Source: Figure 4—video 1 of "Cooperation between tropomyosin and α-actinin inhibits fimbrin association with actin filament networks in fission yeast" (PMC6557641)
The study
The authors ask how actin-binding proteins sort to different actin networks in fission yeast (Schizosaccharomyces pombe). They work with two proteins that crosslink actin filaments: α-actinin Ain1, known from the contractile ring used in cell division, and fimbrin Fim1, known mainly from actin patches, the small actin networks of endocytosis.

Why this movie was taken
It compares normal Ain1 with the mutant Ain1(R216E), which earlier work showed stays bound to actin bundles longer. Top row: cells overexpressing Ain1-GFP. Bottom row: cells overexpressing Ain1(R216E)-GFP. Both are made from the 41Xnmt promoter in cells lacking the normal ain1 gene. Left panels show the GFP-tagged Ain1; right panels show Fim1-mCherry, made from its own gene and used as the actin patch marker, in the same field. All panels are greyscale. Living cells, spinning-disk confocal. The printed clock is in seconds, from 0 to 29; the methods give 1 frame per second for such movies. Scale bars 5 µm.

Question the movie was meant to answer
Where in the cell is each version of Ain1 found when Fim1 is present, and how does its position compare with that of Fim1 over time?

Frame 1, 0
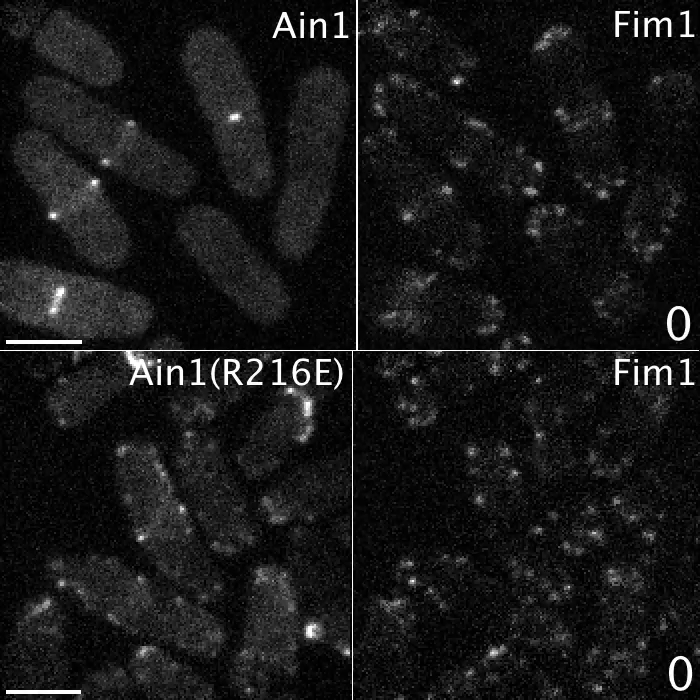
Fission yeast runs separate actin networks from one cytoplasm. Arp2/3 complex builds short, branched filaments in endocytic patches, which typically assemble and disappear within about 20 seconds (PMC6977972), whereas formin builds the longer filaments bundled into the contractile ring. Fimbrin Fim1 crosslinks and crowds patches, while α-actinin Ain1, normally a fast-exchanging crosslinker, connects ring filaments. The experiment asks whether this sorting survives when Ain1 is overexpressed, and when R216E makes it hold on to bundles longer.

At the start, wild-type Ain1 is sorted to the division site. Two dividing cells carry it as paired mid-cell spots about 3 µm apart, the two sides of a wide ring in cross-section. A third has a bar about 1.7 µm long, roughly a third of the cell's width, probably a partly constricted ring, and a fourth has one central spot, probably a nearly closed ring. Non-dividing cells keep Ain1 diffuse in the cytoplasm, with no clear patches even though Fim1 marks patches at their tips. Fim1 also gathers at the edges of some division sites, so the two proteins can be neighbours there without necessarily sharing a network.

Ain1(R216E) instead occupies many cortical puncta at tips and along cell sides. It also forms paired mid-cell spots in two cells, a bright pair in one and a weaker pair in a longer cell, each about 3.2 µm apart, suggesting rings. The puncta resemble the Fim1 patches, suggesting that slower release lets Ain1 enter patches; matching behaviour over time would strengthen this.

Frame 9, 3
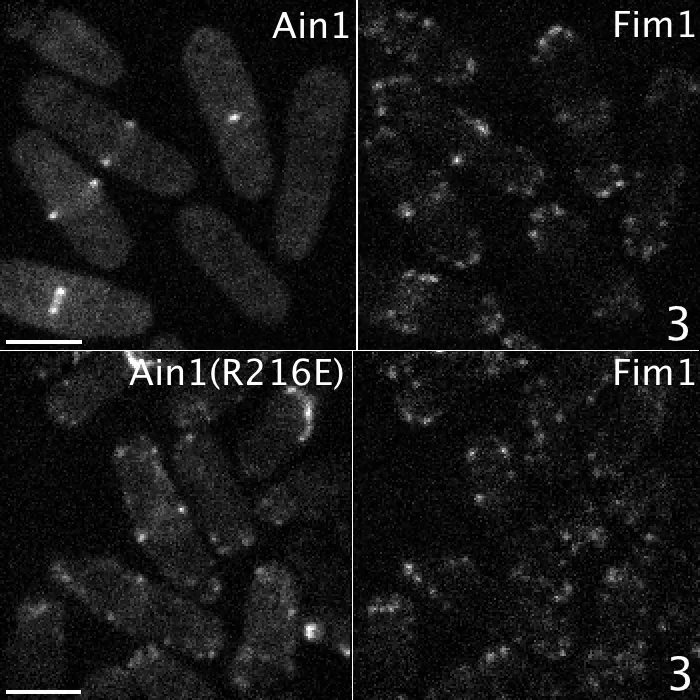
Endocytic patches turn over within seconds, while contractile rings keep their Ain1. In the wild-type row, the paired Ain1 spots, bar and central spot hardly change over these 3 s. Fim1 is changing right beside them: it roughly doubles at both edges of one dividing cell's ring and dims at one edge of the neighbouring cell's ring, with no matching change in Ain1. This supports the idea that these are patches clustered at the division site, probably serving membrane and wall remodelling, next to the ring but separate from it. Tip patches also rise and fall without recruiting visible Ain1.

Ain1(R216E) is more mixed. The bright and the weaker pairs of mid-cell spots persist without equally bright Fim1 counterparts, as expected for rings. Tip puncta are less constant: at one cell's tip they fade as two Fim1 patches there fade. At the tip of the cell with the bright pair, two puncta match two Fim1 patches in position. Both observations strengthen the case that R216E enters patches, although three seconds is too short to compare their lifetimes.

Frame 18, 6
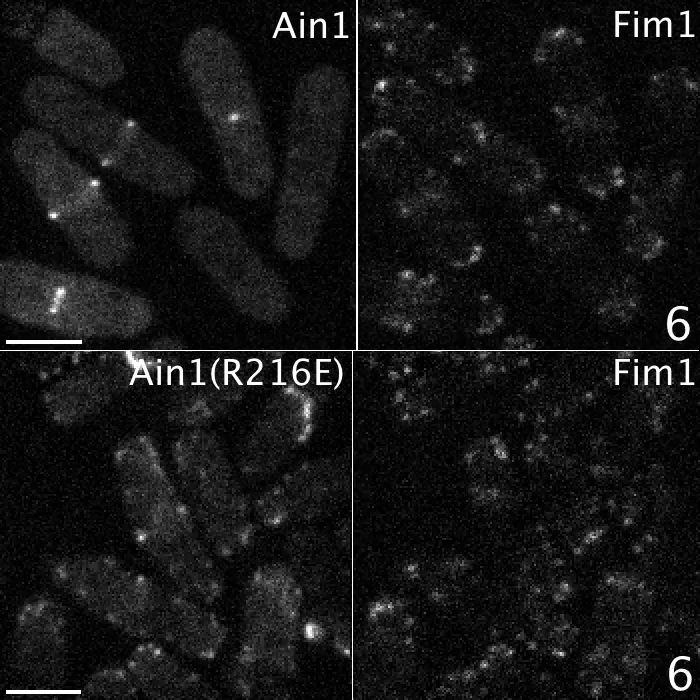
Patches have now run through part of their life cycle, while the rings keep their Ain1. In the wild-type row, Fim1 fades steadily at one edge of the first ring, as expected when a patch disassembles. At that ring's other edge it brightens for a further second or two, then halves, and it dims at an edge of the neighbouring ring. The Ain1 spots there persist, so losing nearby patch actin does not remove ring crosslinker. One patch also disappears from a non-dividing cell's tip while its Ain1 stays diffuse, indicating that overexpressed wild-type Ain1 still barely enters patches.

In the R216E row, puncta rearrange at several tips within these 3 s, compatible with patch turnover. At the tip of the cell with the bright pair of mid-cell spots, one Fim1 patch fades and R216E there drops by about half, while the other site keeps both proteins. The mutant therefore leaves a fading patch at least in part, and nothing here shows that it clearly outlasts Fim1. Another cell holds a bright cortical R216E band with only faint Fim1, probably a stable bundle rather than a row of patches.

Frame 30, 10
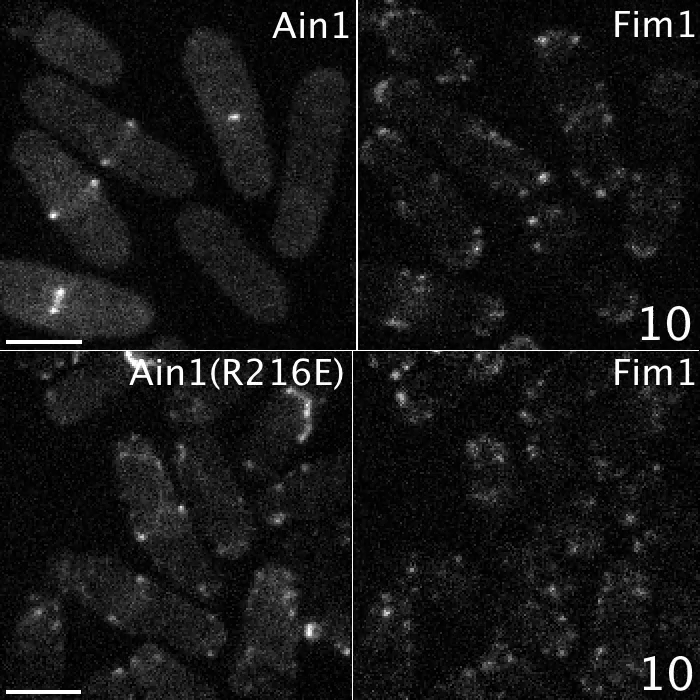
The wild-type cells keep renewing their endocytic patches, with overexpressed Ain1 still largely excluded. One new Fim1 patch builds up over about 3 s at the tip of a ring-bearing cell. Fim1 at that cell's ring edge meanwhile gives way to a row along the cell's side, 1–2 µm from the ring, either as patches moving along the cortex or as neighbours assembling in turn. Ain1 shows neither change. At a non-dividing cell's tip, one patch fades as another strengthens on its flank against uniformly diffuse Ain1. A fast-exchanging crosslinker probably cannot accumulate where abundant Fim1 competes for the filaments.

Ain1(R216E) follows part of this patch turnover. At one cell's tip, rows of Fim1 and R216E both resolve into fewer spots at similar positions, so their agreement now extends over time. At the tip of the cell with the bright pair of mid-cell spots, patches are too crowded to say which protein leaves first. In that same cell R216E also marks a thin curved line running from near the ring toward the tip, with no matching Fim1, probably a formin-made actin cable. The mid-cell spots and the bright cortical band persist with little Fim1, so R216E probably occupies both short-lived patches and longer-lived bundles.

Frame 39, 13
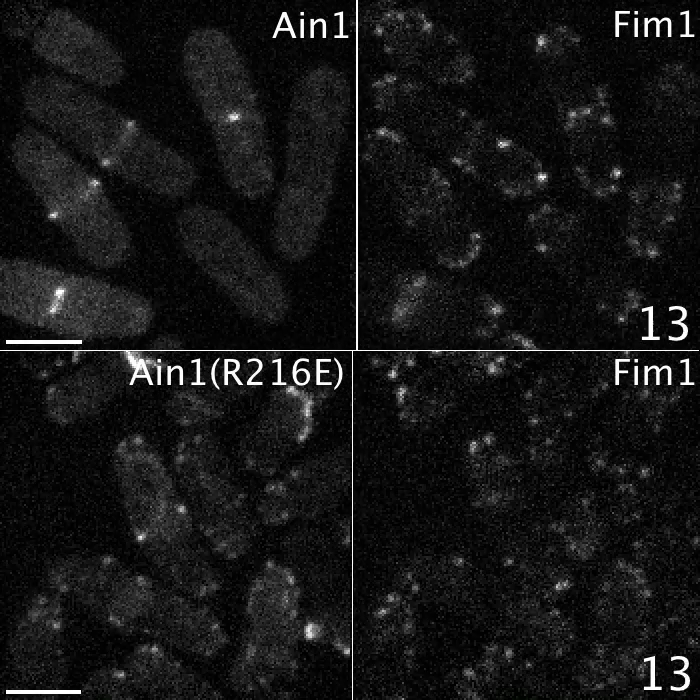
Wild-type cells keep starting and finishing endocytic patches while their ring Ain1 stays put. In one ring-bearing cell, the row of Fim1 along the side resolves into one strong patch nearly 2 µm from the ring, and a new patch forms at the opposite ring edge within about 3 s, yet both Ain1 spots are steady. Fim1 also strengthens around the division plane of the cell with the central spot. Where Ain1 forms a bar, Fim1 gathers into a longer band that overlies the bar and extends past its ends toward the cell sides. These are probably patches crowded against the division membrane, though some Fim1 in the ring cannot be excluded here. At a non-dividing cell's tip, one patch fades over about 2 s against diffuse Ain1.

Ain1(R216E) again follows patches: at the tip of the cell with the bright pair of mid-cell spots, diffuse rims of both proteins sharpen into two matching puncta, which gain R216E and Fim1 over the same few seconds. The mid-cell spots and cortical band persist without matching Fim1, supporting occupation of two kinds of network.

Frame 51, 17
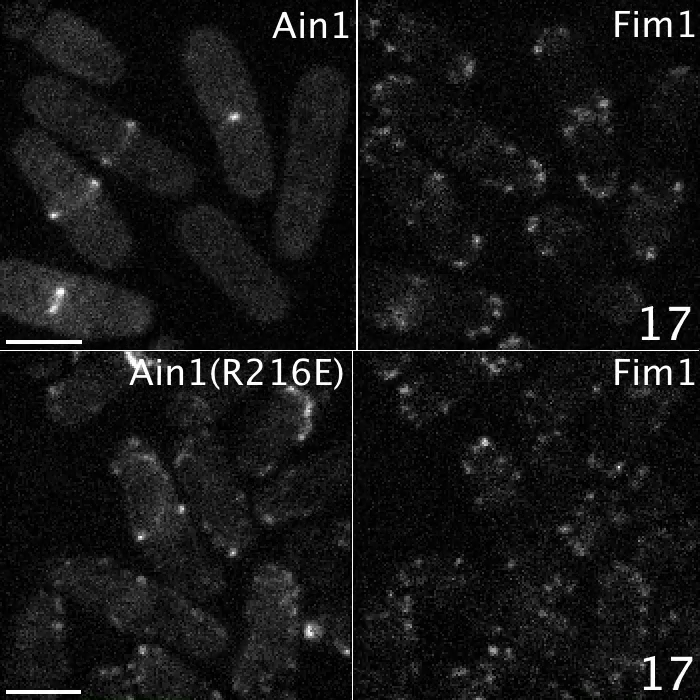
Endocytic patches have disassembled near rings that still hold their Ain1. In the first wild-type ring-bearing cell, the strong Fim1 patch on the cell's side, about 2 µm from the ring, peaks at 14 s and is mostly gone 2 s later. The new patch at its ring edge also fades, and its bright tip patch gives way to a crescent of weaker ones, yet the paired Ain1 spots remain. Fim1 strengthens near a ring edge in the neighbouring cell, again without an Ain1 response. Most informatively, the Fim1 band over the Ain1 bar breaks into spots and then a diffuse cloud while the bar persists, making it less likely that this Fim1 was mainly in the ring. A non-dividing cell loses patches at one tip and gains a pair at the other, all against diffuse Ain1.

Ain1(R216E) still shows both behaviours. Its bright mid-cell pair and cortical band persist, while one side of the weaker pair dims with no Fim1 change beside it, so it may be tilting out of focus or losing filaments. At the tip of the cell neighbouring the one with the bright pair, one punctum brightens strongly between 13 and 17 s as Fim1 at that site also builds up, as expected if R216E loads onto an assembling patch.

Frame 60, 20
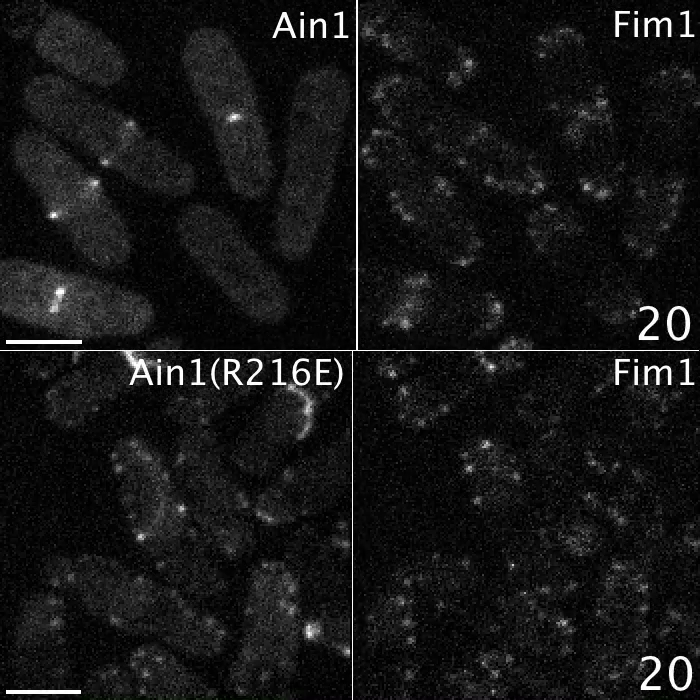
The patches keep turning over while the rings stay in place. In wild-type cells, a row of Fim1 patches assembles beside one edge of a ring within about 2 s, and the Ain1 spot there does not respond. Around the Ain1 bar, the Fim1 cloud gathers again into spots, the clearest just beyond the bar's two ends, as expected of patches flanking the division site. Non-dividing cells lose bright tip patches, one pair giving way to haze, against diffuse Ain1.

R216E now gives better evidence of leaving with a patch. The bright punctum at the neighbouring cell's tip loses more than half its R216E over about 3 s, and Fim1 there fades and becomes diffuse over the same interval, so it was probably in a patch rather than a stable bundle. In the cell with the bright pair of mid-cell spots, puncta at the tip and flanks match Fim1 patches, and a row along another cell's side matches too. The mid-cell spots and cortical band persist, so the mutant's residence probably follows the lifetime of the network it binds.

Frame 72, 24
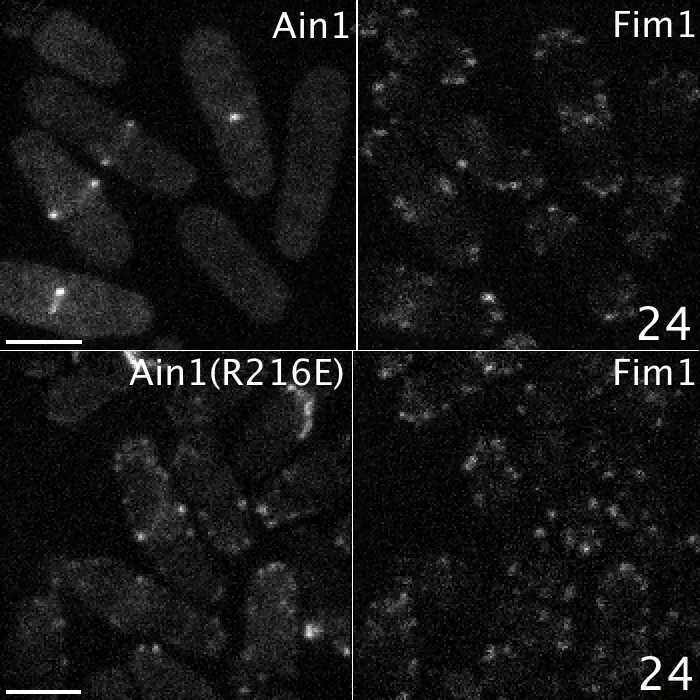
Patches go through another round of assembly and disassembly while the wild-type rings keep their Ain1. In one ring-bearing cell, a new Fim1 patch builds up at one ring edge over about 2 s, almost on top of an Ain1 spot that does not brighten. Even at such close range, the actin arriving with the patch brings no visible extra Ain1. In the neighbouring ring-bearing cell, Fim1 rises and then fades at one ring edge while it builds at the other, and neither Ain1 spot follows. Around the Ain1 bar, most Fim1 spots disperse again into haze while the bar remains. At that cell's tip, Fim1 resolves into two patches, one becoming very bright, yet Ain1 there stays diffuse.

Ain1(R216E) gives another match in time. At the tip of the cell neighbouring the one with the bright pair of mid-cell spots, Fim1 haze resolves into separate patches within about 2–4 s, and R216E puncta there become clearer at corresponding positions. On the tip of the next cell, R216E and Fim1 build up together over about the same time. This supports recruitment during patch assembly, probably because slower release offsets competition from Fim1. The mid-cell spots and cortical band persist without matching Fim1.

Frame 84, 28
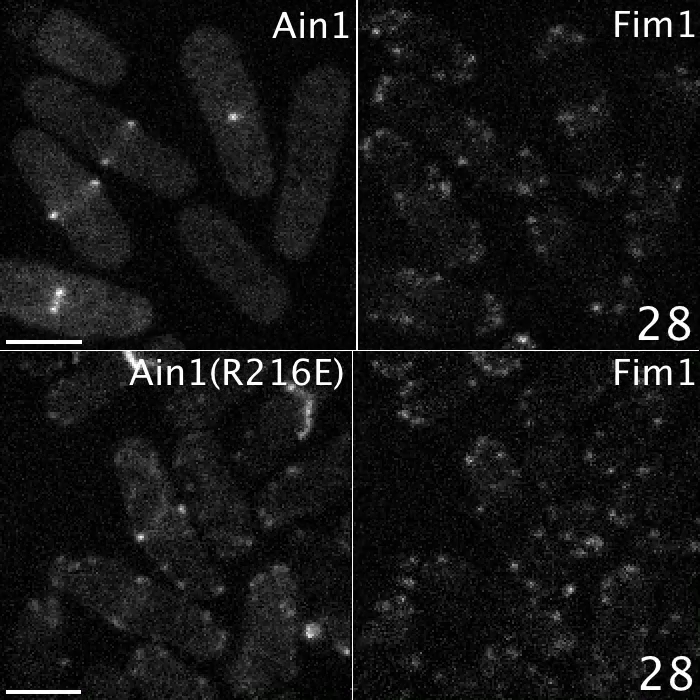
Patch actin is lost and rebuilt while the rings keep their crosslinker. In the wild-type cell with the Ain1 bar, the very bright tip patch loses most of its Fim1 over about 3–4 s, leaving a crescent of weaker patches, while Ain1 there stays diffuse. Fim1 spots gather again near the bar's ends. In the neighbouring ring-bearing cell, Fim1 at one ring edge peaks at 25–27 s and then partly fades, while the other edge loses most of its Fim1, yet the paired Ain1 spots are steady. A non-dividing cell rearranges patches at both tips without an Ain1 response.

Ain1(R216E) gives another case of leaving with patches: a pair of puncta at one cell's tip, matching two Fim1 patches at clock 24, blurs and disappears as those patches fade. Elsewhere the match is looser, since puncta at a neighbouring cell's tip stay dim although the Fim1 patches there start bright and then fade. The mutant's mid-cell spots and cortical band outlast this turnover. Slower release therefore probably lets R216E enter Fim1-rich patches without obviously stopping their disassembly.

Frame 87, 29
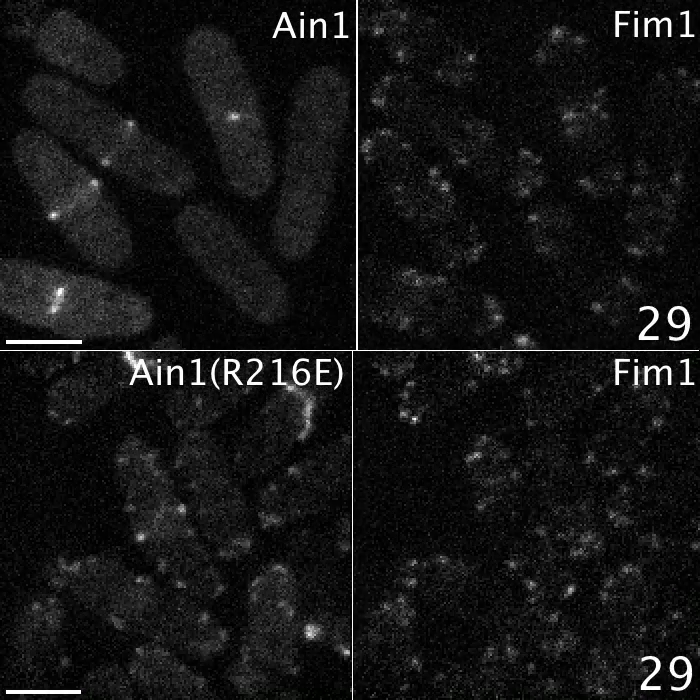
Wild-type patches keep losing and concentrating Fim1 without disturbing ring Ain1, even over this last second. The Fim1 spot at one ring edge of the first ring-bearing cell fades sharply, while two spots become distinct near an edge of the neighbouring ring; both cells keep their paired Ain1 spots. In the cell with the Ain1 bar, the weak Fim1 crescent at the tip condenses toward one spot, against still diffuse Ain1.

Ain1(R216E) again appears at patch sites: at the tip of the cell with the bright pair of mid-cell spots, puncta of both proteins sharpen at similar positions, though one second of weak signal is thin evidence alone. Its mid-cell spots and cortical band persist.

Across the 29 s, wild-type Ain1 stays with rings while Fim1 patches cycle; R216E occupies both patches and lasting bundles. Second by second, changes in R216E follow changes in Fim1 across the field (correlation 0.41, gone when the two are compared 5 s apart), whereas wild-type Ain1 barely follows Fim1 (0.05). Since both versions are overexpressed, a simple excess of Ain1 does not explain the difference. Slower release probably lets the mutant resist displacement by Fim1, but this movie, with Fim1 always present, cannot test that competition directly.

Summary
Fission yeast sorts actin crosslinkers between two networks in one cytoplasm. Branched-actin endocytic patches assemble and disappear within seconds, while contractile rings persist. In wild-type cells, overexpressed Ain1 stays in paired mid-cell spots, a bar and a central spot from 0 to 29 s, and is otherwise diffuse. Fim1 patches cycle around it. A Fim1 band over and beyond the Ain1 bar broke up by 17 s, regathered by 20 s and mostly dispersed by 24 s, without visible loss of the bar. A very bright tip patch at 24 s had mostly faded by 28 s, with no Ain1 response.

Ain1(R216E) occupies cortical puncta as well as mid-cell spots in two cells, a bright cortical band and a thin cable-like line. The bright mid-cell pair, band and line last throughout; one side of the weaker pair dims. Puncta appeared with Fim1 (13, 17 and 24 s) and faded with it (17–20 and 24–28 s), in every cell sampled. Slower release probably lets the mutant withstand competition from Fim1, although patches still turn over. Weak signal, and possible movement through focus, limit the timing of individual patches.

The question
With Fim1 present, wild-type Ain1 is found at division structures and diffusely in the cytoplasm, but not visibly in patches. Fim1 often lies beside or over rings but changes independently of Ain1; frames at 0, 17, 24 and 29 s show this clearly. At about 2,000 detected Fim1 patch spots, wild-type Ain1 was above background in 13%, against 10% at the same places 10 s or more away in time. For R216E the figures were 47% and 14%. The average rise in signal was more than ten times larger for the mutant, so wild-type Ain1 in patches is at most a trace.

R216E and Fim1 also change together: their fluctuations correlate at 0.41 in the same second, and not at all 5 s apart, against 0.05 for wild type. On average R216E trails Fim1 by less than a second, which could simply reflect the two channels being exposed one after the other, so the mutant does not generally outlast Fim1 by seconds. The location and the overlap over time are therefore clear across the field, while single patches remain hard to time. The movie does not test whether Fim1 causes wild-type exclusion, since no cells lack Fim1. Other work reports that Ain1 and Fim1 compete for filaments, and that Fim1 joins the ring when Ain1 is absent (PMC11433389).

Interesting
First, the wild-type cell with the bar has visibly brighter cytoplasmic Ain1 than its neighbours, up to about 1.8 times the dimmest, yet no clear Ain1 patches. Exclusion may hold over a range of Ain1 levels. I am moderately sure, from one cell; plotting patch enrichment against total Ain1 per cell, with and without Fim1, would test it.

Second, R216E forms a bright tip band and, in the cell with the bright mid-cell pair, a thin curved line toward the tip. Both last 29 s, the band with faint Fim1 and the line with none detectable. They could be stabilised formin-made bundles or cables; the band could also be protein accumulated at the cortex. Persistence is clear, but identity is not; an independent actin marker, formin mutants, photobleaching and Arp2/3 inhibition would help.

Third, R216E and Fim1 brightness rise together across patch spots (correlation about 0.6), but not perfectly: at one tip around 24–28 s R216E stays dim beside bright Fim1. The proteins may occupy patches in different proportions or at different stages. I am unsure, given noise, focus and crowding; tracking single patches in three dimensions, aligned to a coat marker, would test this.

